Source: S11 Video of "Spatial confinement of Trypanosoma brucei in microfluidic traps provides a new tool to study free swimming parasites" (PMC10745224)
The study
The authors make PDMS chips bonded to glass coverslips, with arrays of micro-traps of different shapes, heights and densities, load cultured procyclic (insect-stage) T. brucei, and film how the swimming parasites behave around the traps.

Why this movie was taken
It shows live parasites stained with MitoTracker Green, a dye for the mitochondrion (bright in this greyscale fluorescence view). The text also cites it for an experiment in which labelled parasites are added to a chip already holding unlabelled ones; the caption does not say whether that is what is filmed. The line is probably the 2913 parental strain. One field is shown; the large dark V is a trap, probably the long-arm design (arms 78 µm, 44° opening, chip 6 µm high). There is no continuous flow. The clock runs from 00:00:00 to 00:33:00 over 34 frames, read here as one frame per minute for 33 min (format not stated). No scale bar.

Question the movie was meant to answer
Can dye-labelled parasites be followed over time in and around a trap, and where is the labelled signal from frame to frame?

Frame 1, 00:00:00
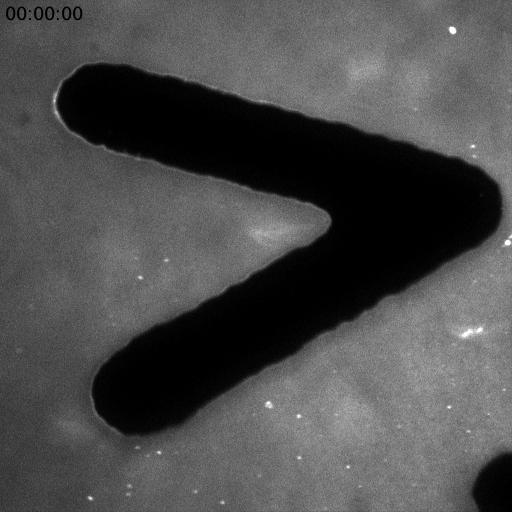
Procyclic *T. brucei* is the tsetse-midgut stage, a slender cell roughly 20 µm long that normally swims flagellar tip first as its attached flagellum beats and twists the body. Each cell has one mitochondrion, a branched network running most of its length. In this stage it is highly active, making ATP largely from amino acids such as proline. MitoTracker Green enters through the membranes and is retained there, so a well-stained cell in focus should show an elongated signal, while its flagellum stays unlabelled. The experiment asks whether that signal can be followed as parasites meet a solid PDMS wall in a thin chamber.

At the start, labelled cells are sparse. The best candidate is a short, uneven streak outside the lower arm, probably part of a mitochondrion; if the arms are 78 µm, it spans only about 5 µm, less than a whole cell. Hazy patches, including one inside the V's apex, may be parasites out of focus or moving during exposure. The many puncta, about 1 µm or less, are too small for whole cells and are more likely dye aggregates or debris. The fluid glows around the dark trap, suggesting free dye or out-of-focus signal. One frame cannot show motility or viability.

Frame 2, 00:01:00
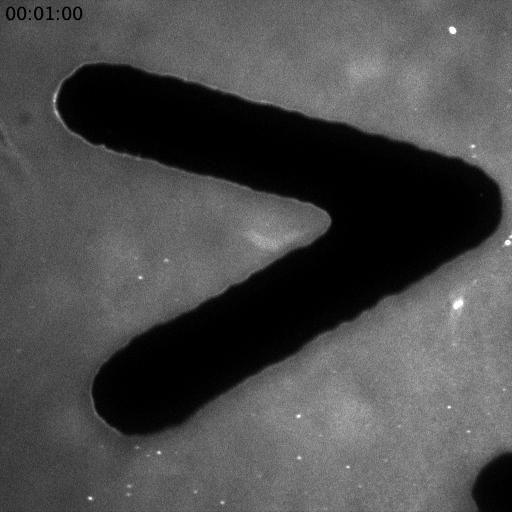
The labelled parasite outside the lower arm appears to have changed place and posture, the first sign of motility here. Its streak has gone, and about 5 µm away, nearer the wall, lies a compact bright spot with fainter extensions spanning roughly 11 µm. If this is the same cell, the spot is probably the best-focused or most heavily stained part of its mitochondrion, with the rest of the body tilted out of focus. Procyclic cells can swim several micrometres per second, so so small a net shift suggests tumbling or tethering, though a minute's gap could hide a long path or a swap of cells.

Most puncta kept their exact positions, which argues against stage drift or bulk flow and supports adherent aggregates or debris; one small cluster below the arm vanished. The haze inside the apex changed from a flat streak to a curved one, consistent with an out-of-focus parasite moving there. A faint, slender streak, possibly another parasite, has appeared beyond the upper arm's tip.

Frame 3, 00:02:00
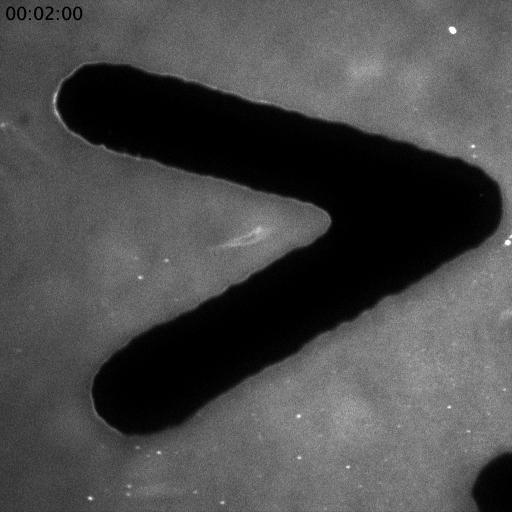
A labelled parasite inside the V has probably come into the focal plane. The curved haze near the apex has been replaced by a tapered streak about 10 µm long, its middle shifted some 5 µm toward the V's opening, with a brighter end facing the apex. Within it, two fine, nearly parallel lines fit branches of the single mitochondrion, though movement during the exposure could also double the signal. This strengthens the earlier reading of the haze as a cell. The posture alone does not show which end is flagellar, or whether the parasite is leaving.

Outside the lower arm, the bright spot and its extensions are gone while neighbouring puncta stayed put, so swimming away or out of focus is likelier than bleaching. This argues against the tethering I suggested. A faint smudge at the field edge, about 8 µm away, could be that cell. Another faint streak below the lower arm's tip suggests a further passing parasite, but minute-long gaps prevent matching identities.

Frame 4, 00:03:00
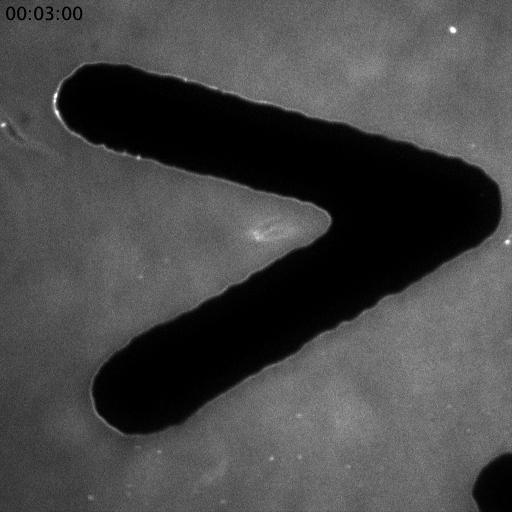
The labelled parasite inside the V has probably stayed in the pocket while a different part of its mitochondrion came into view. Its brightest spot moved only about 1 µm, but the tapered stretch on the opening side has faded, and a hazy, loop-like extension about 8 µm long now reaches toward the apex. The signal therefore seems to lie deeper, and its bright end to face the opening, without the cell needing to swim or turn around; a small tilt or roll, or the focal shift below, would be enough. The paired outline could be mitochondrial branches or defocus.

Many puncta dimmed together in place while the trap rim sharpened, so a focal shift is likelier than dye loss, and the smudge at the field edge may have vanished for that reason. The slender streak beyond the upper arm's tip kept its position and is clearer: two fine lines flank a dark gap beside a bright spot, with a tapering tail. My earlier reading of a passing parasite now looks weaker than one staying put. A new curved haze below the lower arm may be another parasite out of focus.

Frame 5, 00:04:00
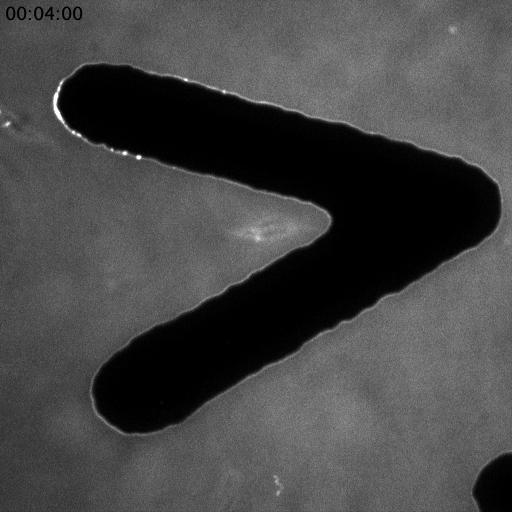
The labelled parasite inside the V has probably stayed in the pocket, because its brightest spot lies within about 1 µm of where it was. Around that spot the loop-like outline has blurred into haze spanning roughly 14 µm, now reaching toward the opening as well as the apex. The spot is therefore probably a well-stained stretch of mitochondrion rather than a cell end, which weakens my reading that the cell turned around. A parasite attached or wriggling in place fits, but a minute's gap cannot separate these, and defocus alone could change the outline.

The focal plane has shifted again: nearly all free-lying puncta faded together, while beads along the upper arm brightened where they already sat, as expected of dye or debris stuck to PDMS. A crooked, beaded streak about 4 µm long has appeared below the lower arm, perhaps part of a newly arrived parasite's mitochondrion, or an aggregate brought into focus. The structure beyond the upper arm's tip stayed put, favouring a stationary object.

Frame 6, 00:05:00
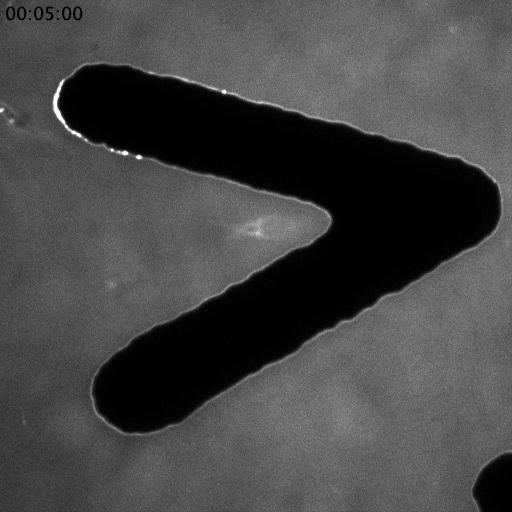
The labelled parasite inside the V has probably held its place for another minute, since its brightest spot lies within about 1 µm of where it was at 03:00 and 04:00. For a stage that can swim several micrometres per second, this favours a cell attached, or barely moving, over a free swimmer. Its haze toward the apex has thinned, and the core now resolves into a small triangular outline about 4 µm across around a darker gap. That would fit a loop of its branched mitochondrion, but a small tilt or focal change could produce it without any remodelling.

The crooked streak below the lower arm is gone after a single frame. A passing parasite would fit, but an isolated punctum outside the upper arm also dimmed, so lost focus is possible. A faint haze near the lower arm's inner face is slightly clearer, perhaps another cell. Most beads on the upper arm kept their places, still fitting adherent dye or debris.

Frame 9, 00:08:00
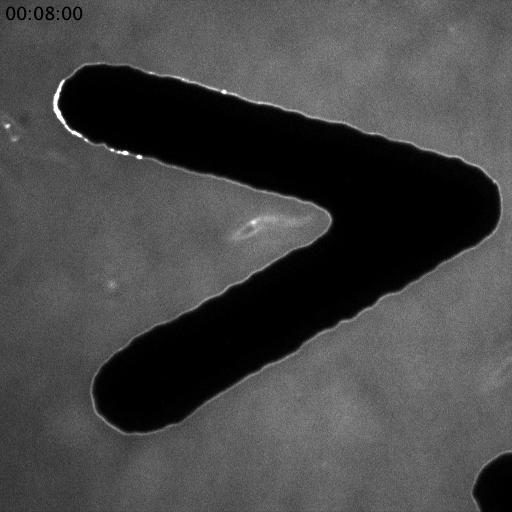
The labelled parasite inside the V is probably bending and tilting where it lies rather than swimming out, and it now shows more of its length. Its signal lengthened, shrank back to a compact spot, then drew out into a wavy form about 15 µm long. It has a loop around a dark gap toward the opening and a slender tail toward the apex, while the brightest point stayed within about 2 µm. This fits one long mitochondrion in a flexing body. The loop is probably branches of that network, seen through changing tilt or focus rather than remodelled. Attachment or a weakly motile cell remain possible.

I should correct my stationary reading beyond the upper arm's tip: the paired spots and the faint tail behind them shifted about 3 µm together, mostly in the first minute, while beads on the trap stayed put. A single body with a tapering tail suggests a parasite more than loose debris. Conversely, the haze near the lower arm has not moved, so adherent material now looks likelier. Two faint streaks at the field's edge, one below the lower arm at 06:00 and one outside it now, each lasted a single frame and may be passing cells.

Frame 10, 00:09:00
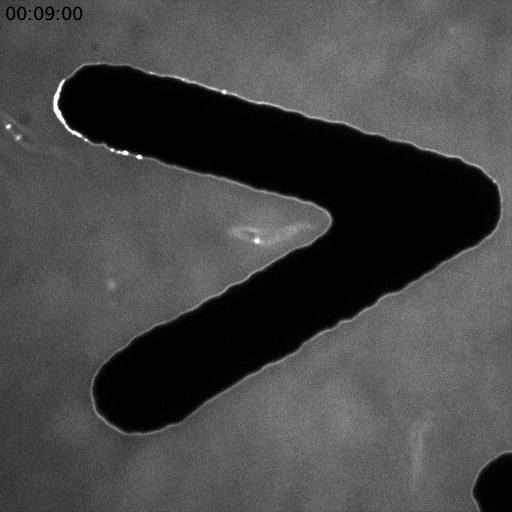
The labelled parasite inside the V has probably rolled about half a turn on its long axis while staying in place. Both ends of its signal lie within about 2 µm of where they were, but the middle, which bowed toward the upper arm, now bows toward the lower one. The brightest stretch of mitochondrion crossed with it, by roughly 3 µm, from one flank of the body to the other, while the loop stayed on the opening side. Bending alone would have left that stretch on the same flank; rolling a curved cell gives this near mirror image. Procyclic cells are known to rotate as they swim, with a flipping motion and a rather stiff posterior end (PMC5570225), so the flagellum probably drives the roll, though fluid could turn a slack cell. Either way the cell is held loosely or confined, which weakens my idea of one bright spot fixed to a surface.

Outside the lower arm, the edge streak is gone and a faint one about 12 µm long lies some 20 µm away. Procyclic cells could easily cover that in a minute, but it may be a second parasite. Beyond the upper arm's tip, the spots moved only about 1 µm and the tail is clearer, still probably a parasite.

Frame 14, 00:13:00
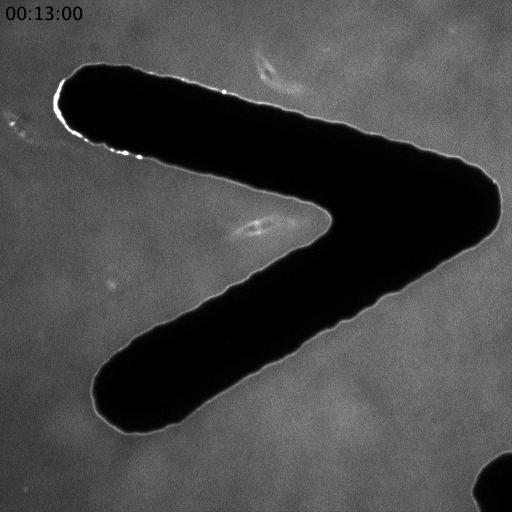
The labelled parasite is still held in the V, rolling and perhaps flexing repeatedly without leaving. Its body bowed toward the lower arm at 09:00, looked straighter at 10:00, arched toward the upper arm at 11:00 and 12:00, then straightened again. The loop stayed on the opening side, and the brightest stretch of mitochondrion, moving about 3 µm, lay on the outer flank of each bow. In the straighter views at 10:00 and 13:00 it spread into a crosspiece between two dark gaps. A curved cell with one stable network would look like this as it rolled, so remodelling is not needed. Flagellar beating probably drives this, though one frame per minute cannot resolve beats or separate attachment from confinement.

A second labelled parasite, about 11 µm of it visible, has come in from the field's edge, where a trace showed at 12:00, to lie outside the upper arm, consistent with free swimming. Its mitochondrion also has a loop around a dark gap and a fainter tail, so this shape is probably ordinary anatomy, perhaps branches passing around the nucleus. The streak outside the lower arm had gone by 10:00, as expected of a passing cell. The spots beyond the upper arm's tip crept about 1 µm; their outline, with dark gaps and a tail, again resembles a parasite.

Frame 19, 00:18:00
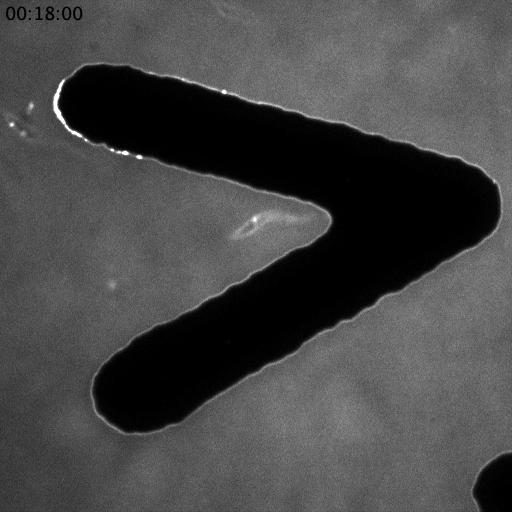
The labelled parasite in the V is still rolling or flexing in place. It bowed toward the lower arm at 14:00, straightened at 15:00, then arched toward the upper arm from 16:00 to 18:00. Its brightest stretch of mitochondrion shifted about 3 µm and again lay on the outer flank of each bow, as expected if a curved body turned over. The loop stayed on the opening side, favouring one stable network. The flagellum probably drives the turning, though passive rolling remains possible.

The second parasite moved about 20 µm per minute along the outside of the upper arm toward the apex, and was gone by 16:00. A speck rounded that arm's tip at 4–10 µm per minute, while a thin curved fragment moved past the opening and the lower arm's tip. These diverging paths suggest slow residual flow splitting around the trap, with the pocket perhaps sheltered. Fixed puncta were therefore weak evidence against flow, and the second parasite may have been carried rather than swimming freely. The probable parasite beyond the upper arm's tip held its place as the speck drifted by, so it is probably attached or lodged.

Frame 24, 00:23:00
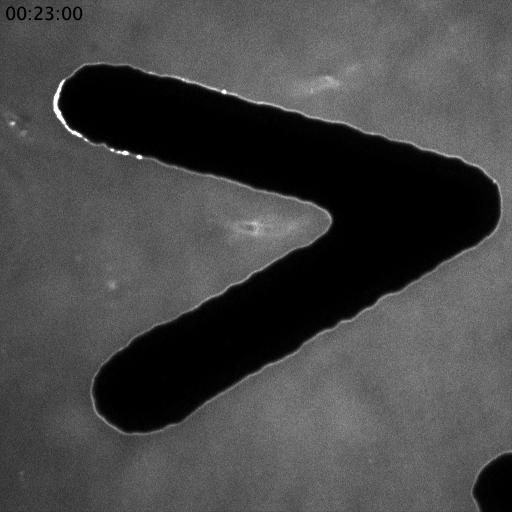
The parasite in the V remains lively but goes nowhere. It arched toward the upper arm until 20:00, bowed toward the lower arm by 21:00, arched back within the next minute, then flattened and blurred by 23:00. Its brightest mitochondrial stretch swung about 3 µm, to the outer flank of each new bow, with the loop still on the opening side. That change of flank points to a curved cell rolling over rather than bending in one plane. The flagellum probably turns it, but minute-long gaps hide how many turns it makes, and tilt contributes.

Outside, a faint paired streak, probably another mitochondrion, travelled 20–25 µm per minute beside the upper arm toward the apex, repeating the second parasite's route. Small fragments drifted at about 10 µm per minute past the lower arm's tip, while one entering the opening slowed to roughly 3 µm per minute. This strengthens the residual-flow reading and a sheltered pocket: at under 0.5 µm per second, cells may be carried while tumbling.

A later streak, perhaps one parasite, moved about 12 µm toward the upper arm, across that drift. This hints at self-propulsion, unless it was two cells.

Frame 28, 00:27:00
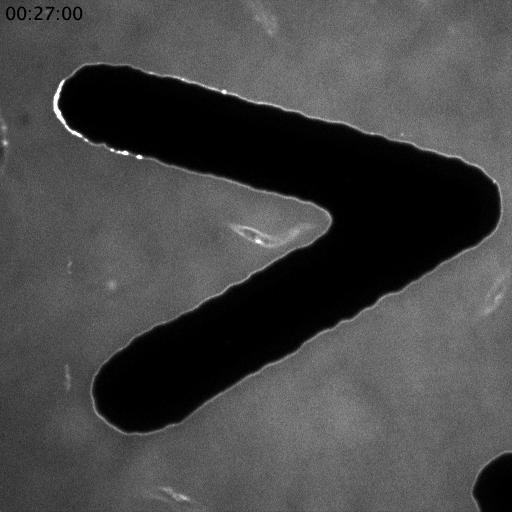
The parasite in the V is still changing posture without leaving. Over four minutes it went from a flat, blurred form to a sharp bow toward the lower arm, with its brightest mitochondrial stretch about 3 µm nearer that arm, on the bow's outer flank. The loop, still on the opening side, now encloses a clear dark gap. Rolling and refocusing probably both contribute, and this gradual swing makes passive turning harder to dismiss.

Outside the upper arm, what is probably one parasite touched the wall, then appeared as a compact loop, a crescent and a streak heading away. Despite drift toward the apex, it stayed within several micrometres for three minutes, then shifted about 11 µm outward. That suggests swimming with tumbling, unless cells exchanged. By contrast, a streak below the lower arm moved roughly 17 µm in a minute, while a fragment crossing the opening sped from about 2 to 9 µm per minute, both fitting residual flow.

Beyond the upper arm's tip, the spots turned and shifted with an elongated dark outline, and the faint tail behind them swung by several micrometres, so they probably belong to a poorly stained parasite now moving from its place.

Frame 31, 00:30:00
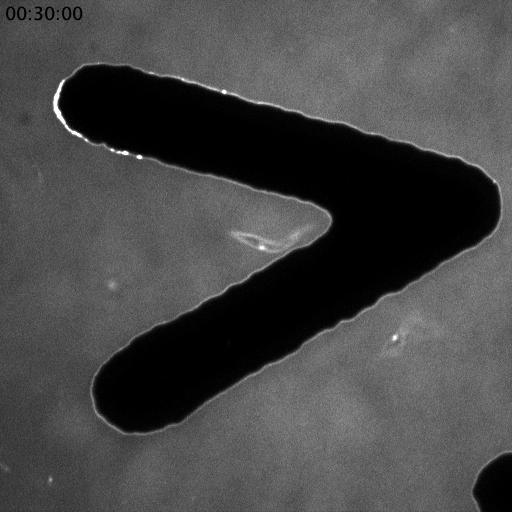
The parasite in the V has kept nearly one posture for three minutes, its bend pressed close to the lower arm's inner wall, perhaps touching it. Its brightest mitochondrial stretch moved only about 1 µm, and two fine branches, blurred at 29:00, returned around the same dark gap. Bending has paused or falls between samples; wall contact may be limiting it, and loss of vigour is possible.

Outside the lower arm, a probable single parasite moved 5–10 µm per minute from near the apex toward the arm's tip. It changed from a streak to a loop with a bright end, then to a bright spot with a bent tail, so it was turning or tumbling. A fragment rounding that tip drifted the other way at about 13 µm per minute. Swimming against the drift is plausible, but flow rounding the apex could also carry the cell this way.

The poorly stained parasite beyond the upper arm had gone by 28:00, so any attachment was temporary.

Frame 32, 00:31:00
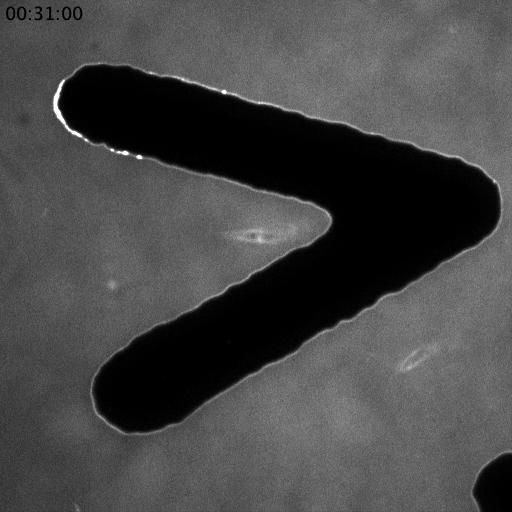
The parasite in the V has come off the lower arm's inner wall and straightened, so the three-minute hold against that wall was neither firm adhesion nor a lasting loss of bending. Its sharp bend has flattened and its middle lies roughly 2.5 µm farther from the wall, while the brightest mitochondrial stretch moved only about 1.5 µm. The signal is blurrier, so the body probably also tilted or rolled. A bright crosspiece between two dark gaps is back, as at 10:00 and 13:00, again favouring one stable network seen from changing angles.

Outside the lower arm, probably the same parasite moved about 5 µm away from the wall, with almost no progress toward the arm's tip. Its bright spot with a bent tail is now a narrow, closed outline about 8 µm long, lying nearly parallel to the wall, probably paired mitochondrial branches. A faint fragment near the field's edge probably still follows the drift. The parasite's sideways step fits tumbling or weak swimming better than steady transport along the wall, unless cells exchanged.

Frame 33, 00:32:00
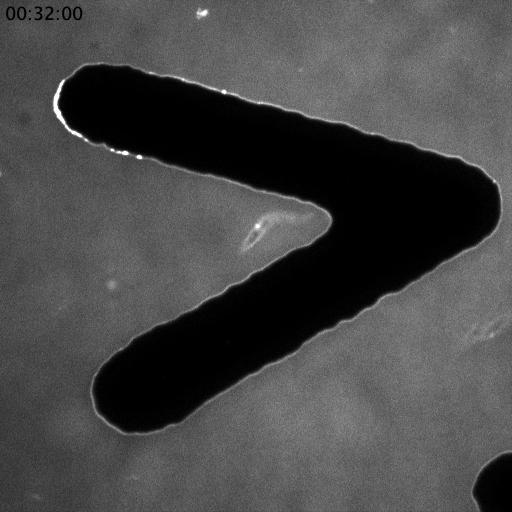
The parasite in the V has probably flipped over again within a minute, so its straighter form at 31:00 was a passing view and the flagellum probably still works. Its middle arched about 3 µm toward the upper arm while the opening-side end swung toward the lower one, and its brightest spot crossed to the flank facing the upper arm. With the spot again on the outer side of the bow, a curved body that has rolled explains this better than bending alone. The mitochondrion is sharper: a long loop around a dark gap on the opening side, the brightest spot beside it, and a hazy tail reaching toward the apex. This again fits one stable network seen at changing tilt.

Outside the lower arm, the narrow closed outline has gone. A fainter paired streak, probably the same cell, lies roughly 12 µm back toward the apex side. That reversal weakens steady flow around the apex as the explanation for its earlier course, but a swap of cells remains possible. A compact bright cluster about 2 µm across, newly arrived beyond the upper arm, is more likely an aggregate than a whole parasite.

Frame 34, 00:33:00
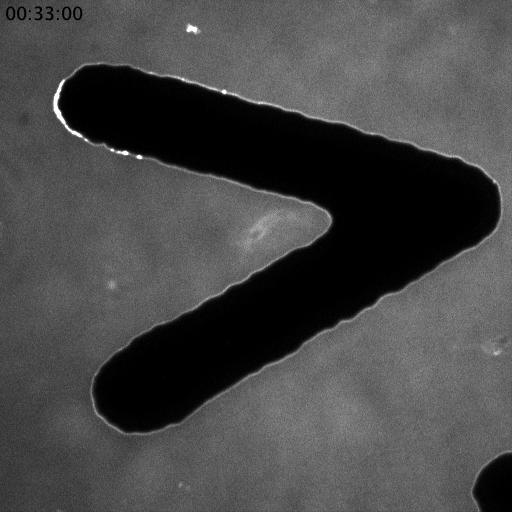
The parasite in the V has probably tilted or moved vertically within the 6 µm chamber. Its bright spot and tail have softened into haze while the trap rim and wall beads stayed sharp, so a focal shift or dye loss is unlikely. The loop around the dark gap remains within about 1 µm of its place, consistent with one stable mitochondrial network in a cell that is still held locally.

Outside the lower arm, probably the same parasite moved about 4 µm farther from the wall. Its paired streak is now a compact patch 4–5 µm across with a bright edge, as expected if it turned partly end-on while tumbling.

The cluster beyond the upper arm moved about 3 µm toward that arm and its tip, the way a speck drifted there at 14:00–16:00, whereas cells nearer the apex went toward the apex. Residual flow probably divides along this arm, so drift can explain the cluster. MitoTracker thus allowed the confined cell to be followed to the end, but minute-long gaps leave passing cells' identities uncertain.

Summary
Procyclic *T. brucei* swims by beating a flagellum attached along its body, powered largely by one branched mitochondrion. MitoTracker Green showed part of that network in sparse cells around the trap. One parasite probably occupied the V throughout: it appeared as haze at 00:00, came into focus at 02:00, and from 08:00 showed a loop around a dark gap and a tail toward the apex. It repeatedly arched toward either arm, lay close to the lower arm from 27:00 to 30:00, straightened at 31:00, arched again at 32:00 and blurred at 33:00. Its brightest stretch moved only about 3 µm, but in every strong bow it lay on the outer flank, whichever arm the bow faced. Bending in one plane would not do that, so a curved cell was probably rolling about its long axis while attached or confined, with flexing and tilt contributing. Other parasites passed outside, including one along the upper arm from 12:00 to 15:00 and a probable tumbling cell from 27:00 to 33:00. Fragments drifted at 2–13 µm per minute, some toward the upper arm's tip and past the opening, while some cells moved along the upper arm toward the apex. This suggests slow residual flow dividing around the trap, which may have carried some cells.

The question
The movie answers this partly. One labelled cell can be followed in the V for most of 33 minutes, most clearly from 08:00 to 32:00; before then, and at 33:00, its outline is blurred and continuity is inferred from position. Its signal stayed in the inner pocket near the apex (04:00, 13:00, 27:00). A second, poorly stained cell probably lay beyond the upper arm's tip from about 01:00 until 27:00, then left. Elsewhere, labelled streaks appeared along the upper arm (12:00–15:00, 18:00–20:00, 22:00–27:00), below the lower arm (26:00–27:00) and beside it (27:00–33:00), each for a few frames. Procyclic cells swim at around 4 µm per second (PMC3358310), so one could cross the field between frames, and their identities and paths remain uncertain. Without an unlabelled cell channel, the movie cannot show whether populations were mixed.

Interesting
1. The parasite in the V rolled without leaving. It may be attached by one end, pinned between roof and floor, too weak to swim out, or swimming into the corner. Procyclic cells have a stiff posterior end and bend more toward the flagellar tip (PMC5570225), so the straight loop toward the opening and wavy tail toward the apex hint that it faced inward. I am fairly sure of its persistence and rolling, but not of the cause. Companion brightfield movies of V traps also show cells lingering in this pocket. High-speed imaging with a flagellar label, taller chambers and gentle flushing would separate these.

2. Several cells showed a mitochondrial loop around a dark gap (13:00, 27:00). In the trapped cell its branches stayed about 1.7 µm apart as the cell rolled, as if they surround something rather than forming a flat ring. The nucleus is one candidate, but an empty gap in the network is possible. I am fairly confident that the loop recurs, but unsure what fills it. A live DNA stain, a matrix-targeted fluorescent protein and fast z-stacks would tell.

3. Beyond the upper arm's tip, two bright spots sat in a dim outline with dark gaps and a tail that shifted (13:00, 24:00, 27:00). I am fairly confident this is a parasite, less so why it is dim: poor staining, stained material outside the mitochondrion, or damage with a fragmented mitochondrion. Brightfield, a second population label, a membrane-potential dye and a viability dye would distinguish them.

